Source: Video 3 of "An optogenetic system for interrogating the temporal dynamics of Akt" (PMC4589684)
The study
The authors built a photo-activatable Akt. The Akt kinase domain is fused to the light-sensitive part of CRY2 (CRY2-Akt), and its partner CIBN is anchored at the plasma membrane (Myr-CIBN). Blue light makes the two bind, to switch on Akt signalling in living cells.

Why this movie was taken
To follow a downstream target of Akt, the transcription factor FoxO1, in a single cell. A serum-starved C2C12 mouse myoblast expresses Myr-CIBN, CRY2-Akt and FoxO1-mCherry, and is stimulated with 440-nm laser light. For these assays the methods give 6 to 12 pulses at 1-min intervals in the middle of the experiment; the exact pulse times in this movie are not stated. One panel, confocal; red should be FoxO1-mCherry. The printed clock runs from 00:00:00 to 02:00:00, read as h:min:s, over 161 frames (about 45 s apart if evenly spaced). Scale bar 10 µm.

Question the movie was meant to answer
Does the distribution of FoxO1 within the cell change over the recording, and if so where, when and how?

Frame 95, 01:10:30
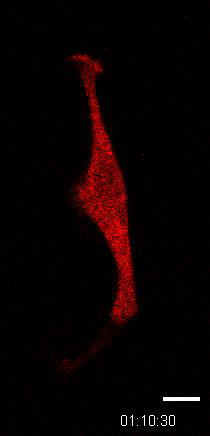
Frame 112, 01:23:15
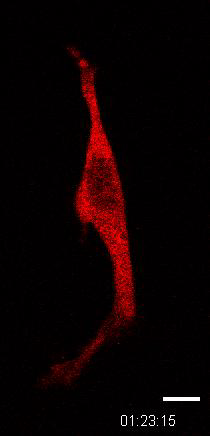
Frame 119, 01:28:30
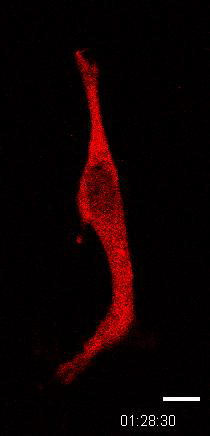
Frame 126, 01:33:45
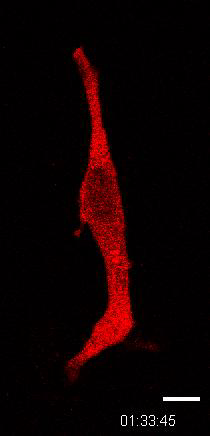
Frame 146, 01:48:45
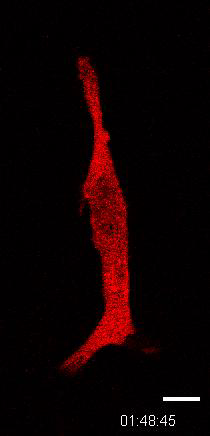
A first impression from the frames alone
FoxO1 leaves the nucleus a second time with no light marker, more slowly and for longer than the first time. Seen: the nuclear oval is barely visible at 01:08 to 01:10, distinct by 01:15:00, sharp at 01:28:30 and softening after about 01:34. No stimulation disc appears after 24:45. The notes measure a shallower trough (just under 0.5 against about 0.43) but a longer stay below 0.6 (about 25 against 14 min). Established: CRY2-CIBN pairs separate within minutes in the dark, so residual recruitment alone should not restart export about 46 min later. Inference: a delayed PI3K-Akt rebound after FoxO1 returned, or a spontaneous Akt pulse, could produce a slow, long exit. Unmarked light, nuclear import changes or reduced cytoplasm above the nucleus could also do it. The authors call the movement oscillatory, so recurrence itself is not new; its different kinetics and missing trigger are the open points.

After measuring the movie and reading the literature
FoxO1 leaves the nucleus again without marked light
In one muscle cell, about 45 minutes after a marked burst of blue light ended, the signalling protein FoxO1 drained from the nucleus a second time, about as far as before and for roughly twice as long; the authors had already reported such repeated movements in 5 of 32 cells.

What cannot be tested comes first. This is one cell and one second exit; there is no inert volume marker, unlit FoxO1 cell or Akt readout, so cause is untested.

FoxO1 leaves the nucleus when Akt phosphorylates it. The movie marks one light train, frames 24-34. After it, the nuclear/cytoplasmic ratio falls to 0.46 at about 27 min, recovers only to 0.73, and from about 68 min falls again to 0.46 at 78 min, across 40 ROI variants. Because my tracked ellipse shifted during the second fall, I retested with stationary discs: 14 of 15 dim, most by 15-33%, and an untracked nuclear minimum falls 17%, while flank cytoplasm brightens. Against this, bands across the whole cell width at the nucleus stay flat, and a cytoplasm-only ratio also shifts by 12%. Signal moves from nucleus to flank as the cell body widens, and the dark region is about 50 px long instead of 66-69. A real exit is likely, but shape may add to it.

The first reader's kinetics hold in part. The second trough is not shallower. 'Slower' depends on definition: lower steepest slope, but a 90-10% time of 9 against 11 min. 'Longer' holds at thresholds 0.55-0.65 (30 against 13.5 min at 0.6) but not clearly at 0.5.

The ratio also declines before the disc appears, from 1.16 to about 0.8, and fixed bands in the presumed nucleus lose about 11%. An untracked minimum shows no loss, so an early start is only a possibility.

Why would FoxO1 leave again? Figure 1d shows CRY2-Akt phosphorylation essentially gone 60 min after first light unless new light is given. That matches the time of the second trough, so a general CRY2-Akt rebound is unlikely. A minority-cell or endogenous PI3K-Akt episode remains the leading guess, helped by the authors' inferred feedback, weak dark activity and a protrusion and ruffle around the exit. Lamella area does not follow the ratio. Akt-independent transport changes, unmarked light and geometry remain open.

Recurrence is not new: the authors report oscillation in 5 of 32 cells and cite this video. Their plotted traces end at 60 min, so the second exit's depth and duration are what remains. FOXO-reporter oscillation is known in metabolically stressed epithelial cells (PMC5730373). No other movie opened has FoxO1. Long recordings of unlit and CRY2-only cells with an inert marker would decide.

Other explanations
1. Shape, thickness or focus change making most of the dip: about 20%. For: shorter dark region, cell body widened at the nucleus (37 to 46 px), full-width bands flat. Against: gradual loss at stationary points inside the nucleus, no jump. May also explain the longer duration.
2. Unmarked blue light: about 7%. Against: one disc episode and one mid-experiment train in Methods; excitation of other fluorophores is described at the end of assays. No laser log.
3. Akt-independent import/export change (stress, other kinases, phosphatase): about 20%. Raised because Fig. 1d shows no late CRY2-Akt phosphorylation. Untested.
4. Late effect of the first light versus spontaneous fluctuation: not separable in one lit cell.
5. Noise or ROI placement: about 3%; moving-ROI bias retested with stationary discs.

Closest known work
PMC4589684 (source, opened): this very cell, called oscillatory, 5/32 cells. Left over: the second exit's depth and duration in one cell, and a possible pre-light start. PMC5730373 (opened): a FOXO3a-mCherry Akt reporter oscillates in MCF10A cells under iodoacetate (periods 18-30 min), phase-locked with AMPK; differs by reporter, cell type, metabolic drug, shorter period. PMC8277355 (abstract only): Akt negative feedback on IRS/PI3K, a possible ingredient. Gross and Rotwein 2016: cited in PMC5730373, not found in search, not read.

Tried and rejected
Bleaching (total red rises ~2.5-fold), saturation (at most 1%), splice or abrupt focus jump (none at 67-78 min). 'Shallower' rejected; 'slower' not robust. Moving-ROI bias: retested with stationary discs, loss persists. Full-width bands: no loss, reported as counter-evidence. Lamella area as correlate: no clean relation. Pre-light decline: mixed results. CRY2-Akt rebound: contradicted at population level by Fig. 1d.

